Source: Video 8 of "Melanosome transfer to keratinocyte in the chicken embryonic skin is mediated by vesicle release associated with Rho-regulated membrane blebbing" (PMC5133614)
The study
The authors label melanocyte-lineage cells by electroporating neural crest in chicken embryos (Hypeco nera), then film pieces of skin kept in three dimensions in agarose, to study how melanocytes pass melanosomes to keratinocytes and whether Rho signalling is involved.

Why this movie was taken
If Video 8, it is a drug test on melanocytes in E9 skin. The Rock inhibitor Y27632 is added during filming, at 314 s by the legend. Green is EGFP, in this study a membrane-tethered form (gapEGFP) marking the melanocyte plasma membrane; keratinocytes are unlabelled. Single confocal view, 20 s between frames for 820 s by the legend. No clock or scale bar is visible in the two frames seen.

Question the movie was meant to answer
Does the surface or shape of the labelled cells change during the recording, and if so, how and when?

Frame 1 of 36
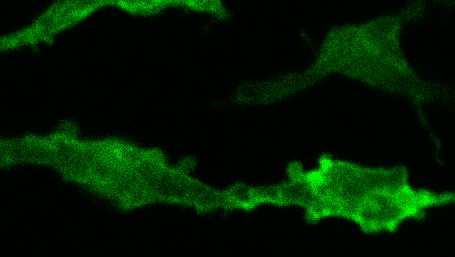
These are melanocytes, neural crest-derived pigment cells, lying among unlabelled keratinocytes that fill the dark spaces between them. Melanocytes make melanosomes and hand them to keratinocytes; in this chicken skin the proposed carriers are membrane vesicles that begin as blebs on the melanocyte surface. A bleb forms when the actomyosin cortex squeezes the cytoplasm and the membrane lifts off the cortex or the cortex breaks locally. Rho, through Rock, keeps myosin II active and so sustains that pressure; the cortex then normally rebuilds under the bleb and pulls it back. If the background is right, Y27632 will be added later to ask whether the surface activity depends on Rock.

At this starting point, presumably before drug, the two cell bodies in the lower part of the field, joined or overlapping through a narrow bridge, carry rounded knobs along their edges and on the bridge, as expected of blebbing cells. One frame cannot show whether these knobs grow and retract. GapEGFP is strongest in knobs and corners of the right-hand body, probably where membrane is folded or stacked. The dimmer melanocyte above is smoother, with tapered processes and a thin, filopodium-like extension, so blebbing appears to differ between neighbours, although a cell partly out of the focal plane would also look smoother.

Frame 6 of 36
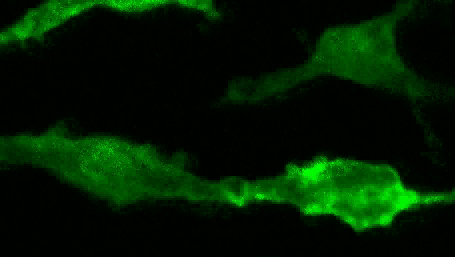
The right-hand melanocyte is remodelling its surface: its square upper corner rounds into a smooth, convex edge, mostly over the last two or three frames, and the small knob beside its outgoing process merges into the outline. The two knobs on its opposite shoulder lose their separate outlines around a patch that stays rich in gapEGFP, so membrane there probably remains folded. Cortical actomyosin pulling protrusions back in, or pressure pushing the corner outward, could both produce this. At the legend's 20 s per frame this takes about 100 s, compatible with bleb turnover known from other cells and before the expected drug addition, so it should not be credited to Rock inhibition.

The left-hand cell's knobs grow fainter but persist, and a ring-like profile on the bridge remains, perhaps a bleb or vesicle in section. All cells shift together, suggesting tissue drift rather than migration; a focus change or image softening could also blur small knobs and the upper melanocyte's thin extension, so their fading is not secure evidence of retraction.

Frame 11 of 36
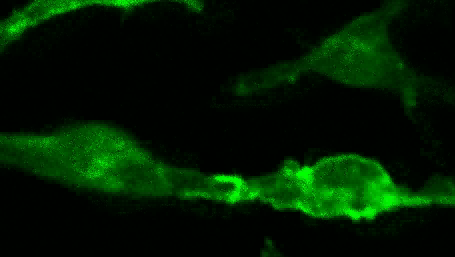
The right-hand melanocyte keeps reshaping its surface: its upper side rounds into a smooth dome while the pointed lower edge is drawn in, mostly over the first two or three frames, leaving small gapEGFP-rich knobs. Its outline becomes about 8% smaller overall, so the cell is rounding up more than swelling outward, as a contracting cortex could make it do, although a shift of plane or the nucleus entering the plane would also give a thin rim over a dim interior. At its shoulder, a knob that had flattened rounds up again by the last two frames, better evidence that these knobs are blebs that come and go.

On the bridge, the ring opens into a bright hook, making a closed vesicle less likely; it is probably a membrane fold or a cup where two cells meet. The left-hand cell's knobs, which persisted earlier, are gone within about 40 s. Another labelled structure appears below, so a focal shift may contribute. At about 200 s by the legend, all this precedes Y27632, so smoothing alone cannot be taken as a Rock effect.

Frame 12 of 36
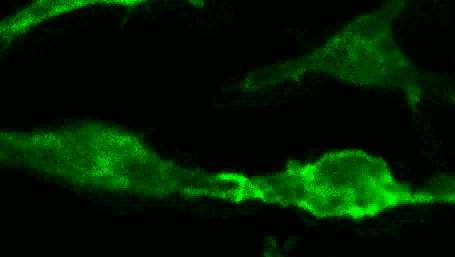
The right-hand melanocyte appears to be drawing its shoulder bleb back in: the knob that had just rounded up is now smaller and squarer, closer to the gapEGFP-rich patch beside it. Regrowth followed by shrinkage within a few frames fits a bleb cycle, in which actin and myosin II probably rebuild a cortex under the bulged membrane and contract it. The small bulge under the adjoining neck also flattens. The dome persists but its rim becomes flatter and more angular, perhaps because cortical tension is now uneven; this one-frame change is small and could reverse.

On the bridge, the hook keeps its form, so it is more stable than the knobs, which favours a fold or cell-cell contact over a bleb. The labelled structure below gains a second arm, so a slight focal shift could contribute to the changes. At roughly 220 s by the legend, Rock should still be uninhibited, consistent with active retraction.

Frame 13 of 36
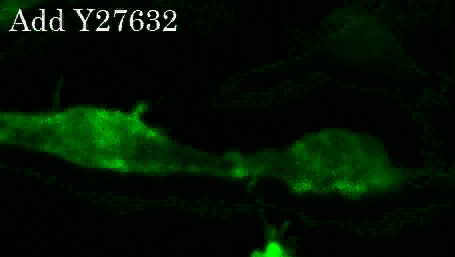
The melanocytes are now meeting Y27632, but the abrupt change is probably mostly a jump in the plane sampled, not a Rock response. The on-screen label confirms the drug experiment. Every labelled cell changes at once: the upper melanocyte almost vanishes, the structure below brightens into a body with thin arms, and the joined pair shifts together. Adding liquid probably moved the tissue. The right-hand melanocyte's lost gapEGFP rim and shoulder bleb therefore cannot be read as cortical relaxation, and its dome persists.

The left-hand melanocyte now shows a hair-thin filopodium-like extension and a short knob-tipped protrusion. Rock inhibition favours thin protrusions in some other cells, but these two may have existed outside the earlier plane. This frame is best taken as a new baseline for judging drug effects.

The label appears at about 240 s by 20 s counting, not 314 s, so frames are missing or spaced more widely, and my earlier timings are uncertain.

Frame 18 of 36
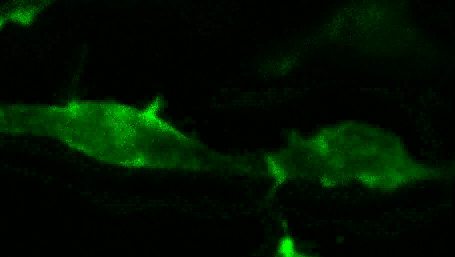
The left-hand melanocyte is extending and reshaping thin protrusions after Y27632 addition. Its filopodium-like extension roughly doubles in length, mostly over the first three frames, and gains a gapEGFP-rich base. The nearby knob-tipped protrusion straightens, then becomes a tapered spike on a broad, membrane-rich base. With Rock inhibited, reduced myosin II tension probably lets actin polymerization dominate, as in some other cells. However, all cells dim midway and recover, so continuing focal drift may also reveal more of the filopodium.

The right-hand melanocyte's dome persists, but its scalloped underside loses some distinct knobs and its outer end tapers. A new blunt bump appears on its neck in the last three frames, so protrusion has not stopped; its form cannot distinguish a bleb from an actin-driven protrusion.

On the bridge, the hook becomes a slanted strand aligned with a thin process from the labelled body below, strengthening the cell-contact reading without proving contact. Drug penetration may still be incomplete.

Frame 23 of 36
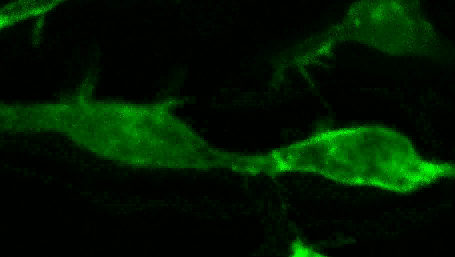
The melanocytes are now shifting from knobbly surfaces to smooth outlines with thin protrusions, as expected if Y27632 is taking effect. The right-hand melanocyte loses its neck bump within about two frames. Its scalloped underside then shallows into a nearly smooth contour by the last two, leaving a spindle with a continuous gapEGFP rim, about a fifth longer for its width. That rim is sharp, so blur does not explain the missing knobs, although a different plane might. With Rock blocked, lower myosin II activity probably reduces the cortical pressure that drives blebs, while actin polymerization continues.

The upper melanocyte shows short finger-like protrusions that lengthen, one reaching as a faint thread toward the right-hand cell; contact is not resolved. A fourth melanocyte, at the edge of the field beyond the left-hand cell, sends out a straight filopodium-like process over the last three frames, so the response is shared between cells. The upper cell's brightening body shows that the plane is still moving, so some protrusions may merely be entering view. The left-hand cell's membrane-rich spike base thins into fine branches.

On the bridge, the bright strand stays in place while its free lower end curls into a knob and is drawn back in. The thin process from the labelled body below breaks into faint beads, so any contact there was temporary or left the plane.

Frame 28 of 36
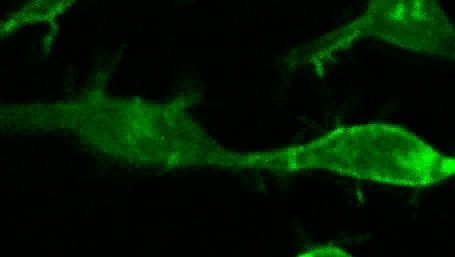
The right-hand melanocyte keeps its smooth, unblebbed spindle shape and now bears thin protrusions, the combination expected if Rock inhibition lowers cortical contractility without stopping actin polymerization. One protrusion on its underside lengthens over the first few frames and later becomes brighter toward its tip; a second, fainter one follows, and hair-like extensions are visible on its upper side. The recording refreshes all its faint detail at once two frames into this interval, so the dimmest hairs may be older than they look, and the loss of the strand to the labelled body below cannot be timed from it. The sustained loss of large knobs is stronger evidence than any single filament.

The upper melanocyte's thread first runs as a faint, continuous line to a short protrusion on the right-hand cell's shoulder, then fades in its middle, so the two cells probably touched briefly without keeping the link. The upper cell's fingers merge into a gapEGFP-rich ridge and a stubby protrusion appears near the thread's base, so protrusions still turn over. The left-hand cell's spikes splay into fine branches, and the fourth melanocyte's process stops lengthening and brightens toward its tip.

A gapEGFP bar now persists across the bridge where the strand lay, about 1.6 times as bright as the bridge beside it. It is probably two apposed membranes, favouring contact between separate cells over a bleb there.

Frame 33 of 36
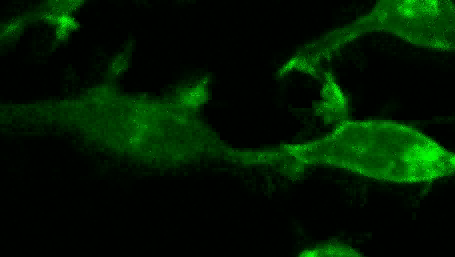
The melanocytes are now spreading broader, membrane-rich protrusions, so their Rock-inhibited surface is active rather than simply smooth. On the right-hand cell's upper side, the short shoulder protrusion that the upper cell's thread had reached widens into a dim flap within about two frames, then lengthens and brightens with gapEGFP. Its ragged, angular outline favours an actin-driven ruffle or small lamella over a rounded bleb. In fibroblasts, Y-27632 by itself drives sustained edge protrusion by lowering contractility (PMC4766498), so that is a plausible cause here. The flap grows stepwise beside a still-sharp cell rim, so a focal shift alone is unlikely.

The upper melanocyte's tip forms a loop that fills and then flattens into an arch, probably a folding ruffle. It nearly meets the flap, but contact is not resolved. The left-hand cell's fine shoulder branches give way to a thick, bright, then tapering protrusion, while its underside blurs. The fourth melanocyte's thin process likewise shortens into a thick club and then spreads into a star, so widening of earlier thin protrusions is common to all four cells.

The bridge's gapEGFP bar fades for about four frames and a dim bulge appears below, so the membranes there may have loosened or tilted out of the plane.

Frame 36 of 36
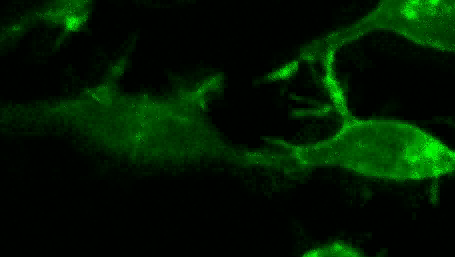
The right-hand melanocyte's flap narrows into a strand that now appears to join it to the upper melanocyte, across the same gap that the faint thread had spanned earlier. The flap first shows gapEGFP-rich edges around a dim centre, then collapses within one frame and thins further, probably as a ruffle folds or turns edge-on. The continuous signal suggests contact, but both cells carry the label, so it cannot show which cell built the strand, or whether they touch, overlap or fuse.

Where the flap's ragged margin lay, straight, finger-like filaments sharpen over the last two frames, and another extends from the neck, consistent with continued actin polymerization. The upper melanocyte's arch becomes a tapered tip, and the left-hand cell's shoulder protrusion bends and frays.

The bridge's gapEGFP bar returns at its former place, strongest at first and then dimming, which supports a boundary between two cells there.

No large knobs return to the right-hand melanocyte, supporting a switch from blebbing to thin, sheet-like or filamentous protrusions under Y27632. Much of its knob loss had already happened before the drug, and the focal jump at addition, with no washout shown, leaves Rock's role likely rather than proven.

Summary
Melanocytes in this skin remodel their surface through two competing systems: actomyosin contraction, which pressurises the cell and drives blebs, and actin polymerization, which pushes out filaments and sheets. Before the drug (frames 1–12, roughly 0–220 s at 20 s per frame), the lower melanocytes carried rounded knobs. One on the right-hand cell's shoulder flattened, regrew and shrank, as a bleb cycle predicts, but most other knobs had gone by frames 6–9 as that cell rounded up and the left-hand cell smoothed. The Y27632 label appears at frame 13 (about 240 s, against 314 s in the legend), together with a jump in plane, so later times are counted from the label. A thin filament on the left-hand cell nearly doubled in length by frame 18 (about 100 s after), while a last rounded bump came and went on the right-hand cell (frames 16–20). By frames 23–28 (200–300 s after) that cell was a smooth, longer spindle, and all four main melanocytes bore thin processes. These then widened into flaps and clubs by frame 33 (400 s after). The right-hand cell's flap narrowed by frame 36 (460 s after) into a strand apparently reaching the upper melanocyte. Transfer to the unlabelled keratinocytes could not be seen.

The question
Yes, the labelled cells change surface and shape; the movie answers how and when only partly. The right-hand melanocyte goes from knobbly (frame 1) to rounded with few knobs (frame 11), then smooth and spindle-shaped with thin filaments (frame 28), then joined to a long strand (frame 36). The left-hand cell exchanges knobs for branching spikes (frames 1, 18, 28). Much of the knob loss precedes the drug; what follows Y27632 is the lack of lasting new knobs and the growth of filaments, then sheets, in several cells, which fits the legend's reading that blebbing stops and filopodia increase. However, thin filaments also occur beside knobs in another of the paper's films, apparently its E9 control, so their presence alone is not a drug signature. Frame 13 brings a focal jump, frames may be missing, and there is one plane and no washout. Rock's role is therefore likely, not proven, and onset cannot be timed precisely.

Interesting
1. A faint thread from the upper melanocyte briefly reaches the right-hand cell's shoulder (frames 23–25); a flap then grows from that site and collapses into a strand across the same gap (frames 29–36). This could be a melanocyte–melanocyte contact that is probed, lost and remade, and that Rock activity normally limits. The continuous signal is fairly clear; true contact is uncertain. Label neighbours in two colours, image fast z-stacks and test dye or membrane exchange.

2. A gapEGFP bar crosses the bridge, fades for about four frames and returns at the same place (frames 24–36). It could be a junction between two cells moving through the plane, or a fold in one. I lean moderately toward a junction. Cadherin staining, mosaic labelling or electron microscopy would decide.

3. GapEGFP-rich patches lie inside the right-hand cell near its outgoing process and in the upper cell's body (frames 28, 36). They could be endosomes or Golgi membrane, perhaps supplying or retrieving surface membrane, but folded surface membrane would look similar. Confidence is low, especially for any drug effect. Use Rab or Golgi markers, membrane-dye uptake and z-stacks, with vehicle controls.

